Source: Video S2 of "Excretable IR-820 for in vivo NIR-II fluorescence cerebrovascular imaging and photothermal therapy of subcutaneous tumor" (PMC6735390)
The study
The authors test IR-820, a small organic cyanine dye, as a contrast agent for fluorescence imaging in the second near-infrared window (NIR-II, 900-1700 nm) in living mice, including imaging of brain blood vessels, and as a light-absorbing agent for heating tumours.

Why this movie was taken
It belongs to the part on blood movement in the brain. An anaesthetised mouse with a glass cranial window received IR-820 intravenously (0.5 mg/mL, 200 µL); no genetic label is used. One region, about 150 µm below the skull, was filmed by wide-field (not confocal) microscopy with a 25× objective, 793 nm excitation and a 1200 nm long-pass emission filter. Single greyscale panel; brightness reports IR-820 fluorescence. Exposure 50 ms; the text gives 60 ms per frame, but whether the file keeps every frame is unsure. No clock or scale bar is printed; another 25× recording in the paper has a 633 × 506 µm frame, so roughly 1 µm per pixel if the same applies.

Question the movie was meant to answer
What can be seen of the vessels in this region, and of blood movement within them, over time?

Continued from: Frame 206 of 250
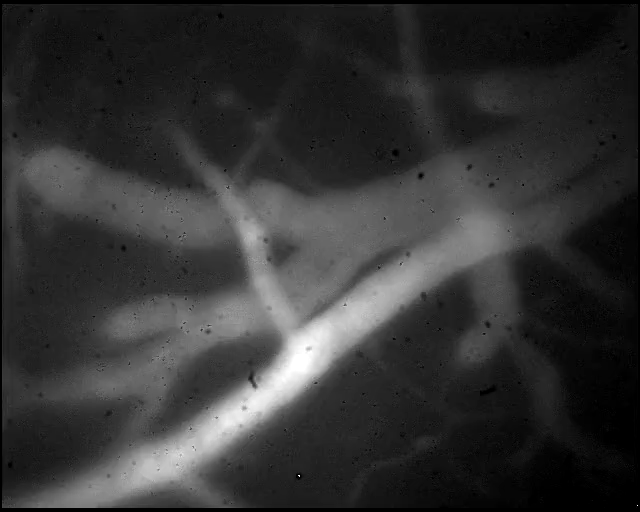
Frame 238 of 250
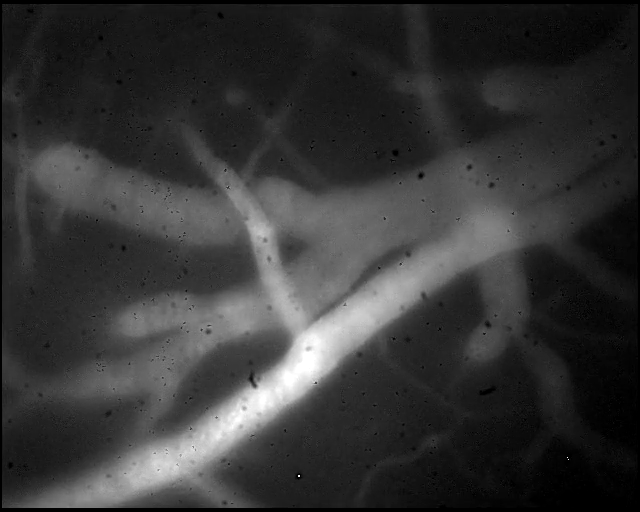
The cortex settles and its veins go on draining toward the trunk. Artery, veins and capillaries make one small early shift of about 10 µm on the borrowed scale, then hold sideways for nearly 2 s if every frame was kept. A bright streak runs in from the small vessel joining the lower venous limb, stepping about 130 µm in one frame, and later streaks appear in the lower limb and in the limb beside the branch's origin. Their direction matches the earlier passages.

The 2 µm breathing-like nod returns about every 15-16 frames. Breathing is therefore visible but far too small to be the large slides, which favours head or stage adjustment.

Focus improves as motion stops. The bead-bearing capillary, the fine vessels joining it and those beside the blunt tip of the upper venous limb become easier to trace, so their perfusion need not have changed. That tip stays rounded with a sharper edge, supporting a vessel turning into depth.

The artery's mottling returns on the side of the branch's origin away from the forked limb, but no patch can be followed. The brightest spot stays at the branch's origin. No calibre change or arterial flow direction is evident.

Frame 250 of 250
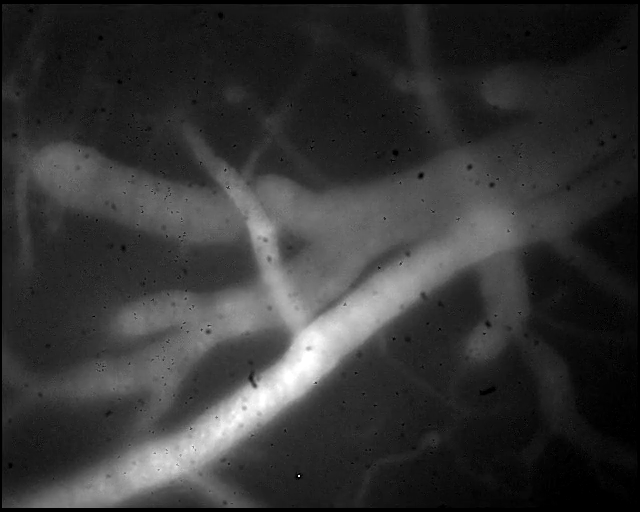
The circulation ends as it has been throughout, with dye filling the same lumens and no vessel clearly changing calibre. Sideways the vessels hold still over about 0.7 s if every frame was kept, while the tail of one breathing-like nod, about 2 µm, passes at the start. The bead-bearing capillary and the vessels joining it grow fainter, its bead looks rounder and softer, and fine vessels beside the blunt venous tip soften too, so a slight depth change is likelier than lost perfusion. A faint streak along the near edge of the upper venous limb at the start may be one more arrival, but it is close to the flicker.

The artery's mottling rearranges on the same side of the branch's origin, and its scalloped look smooths out. Streaming red cells and plasma could do this, but no patch advances and noise or processing remains possible.

Overall, the movie maps the vessels and shows venous drainage: bright bodies have repeatedly moved from the limbs' tips toward the trunk, at about 0.5-2 mm/s on the borrowed scale and interval. Nothing could be followed in the putative artery, so its identity rests on brightness and form, with its flow direction unresolved.

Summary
Pial arteries feed penetrating arterioles and capillaries, and ascending venules return blood to surface veins. IR-820 probably rides on plasma proteins, so it outlines each lumen. From frame 1 to 250 (about 15 s if all frames were kept at 60 ms; frames 78-89 and 131-137 are blank) dye stayed in the same vessels. Bright bodies repeatedly ran along the venous limbs from tip to trunk, for example in frames 7-10, 30-32, 56-58, 113-115 and 123-128. The putative artery and its branch remained brighter than the venous tree, without an advancing dye front, clear dilation or constriction, or obvious leakage, although wide-field haze and probable background subtraction weaken that last point. Capillaries vanished in the grainy stretches but reappeared in place. The cortex nodded about 2 µm every 15 frames or so, probably breathing. From about frame 172 to 207 (10-12 s) it also slid over a range of about 100 µm under fixed specks, reversed twice and settled, most likely through head or stage movement.

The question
The movie answers it for the veins. Vessel layout is clear: frames 1, 170 and 250 show a bright vessel about 40 µm wide with a crossing branch, a converging tree with rounded tips, and fine vessels between them, down to probable capillaries. Blood movement is visible in the tree: separate bodies in several limbs all move toward the trunk, at about 0.5-2 mm/s if the borrowed scale and frame interval hold, near the 2.4 mm/s average of mouse cortical venules (PMC10362155). In frames 149-154 a body comes down a fine vessel at about 0.5 mm/s and appears to join a vein. Converging flow identifies the tree as venous. The putative artery shows no trackable body; at the 5.6 mm/s average of arterioles (PMC10362155) one would move over 300 µm per frame and smear. Its flow direction, and therefore its identity, remains unproven. Speeds are least certain where averaging leaves trails.

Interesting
The brightness gap between putative artery and venous tree lasts throughout, so a first-pass bolus is unlikely. It could reflect depth, illumination or local red-cell content. I am confident that it persists, but not of its cause. A depth stack, filming from injection onward and separately labelled red cells would separate these.

The bright bodies are real moving objects (high confidence), but their nature is open. Plasma-rich gaps, dye aggregates or dye-laden cells would look alike. Intravenous indocyanine green, a related dye, labelled no leukocytes in the mouse retina (PMC4631782), which counts somewhat against leukocytes. Labelling leukocytes and red cells, checking dye-treated blood for aggregates, and faster recording would test this.

Several venous limbs end in blunt tips that keep their form as the cortex moves, and bodies enter at these tips, so they are probably ascending venules turning up from depth (moderate to high confidence). The forked limb at the artery's far end is less clear: it may join the artery or merely lie beneath it (low confidence). Two-photon stacks would trace the connections, line scans would give arterial flow direction, and an arterial wall label would identify the artery.

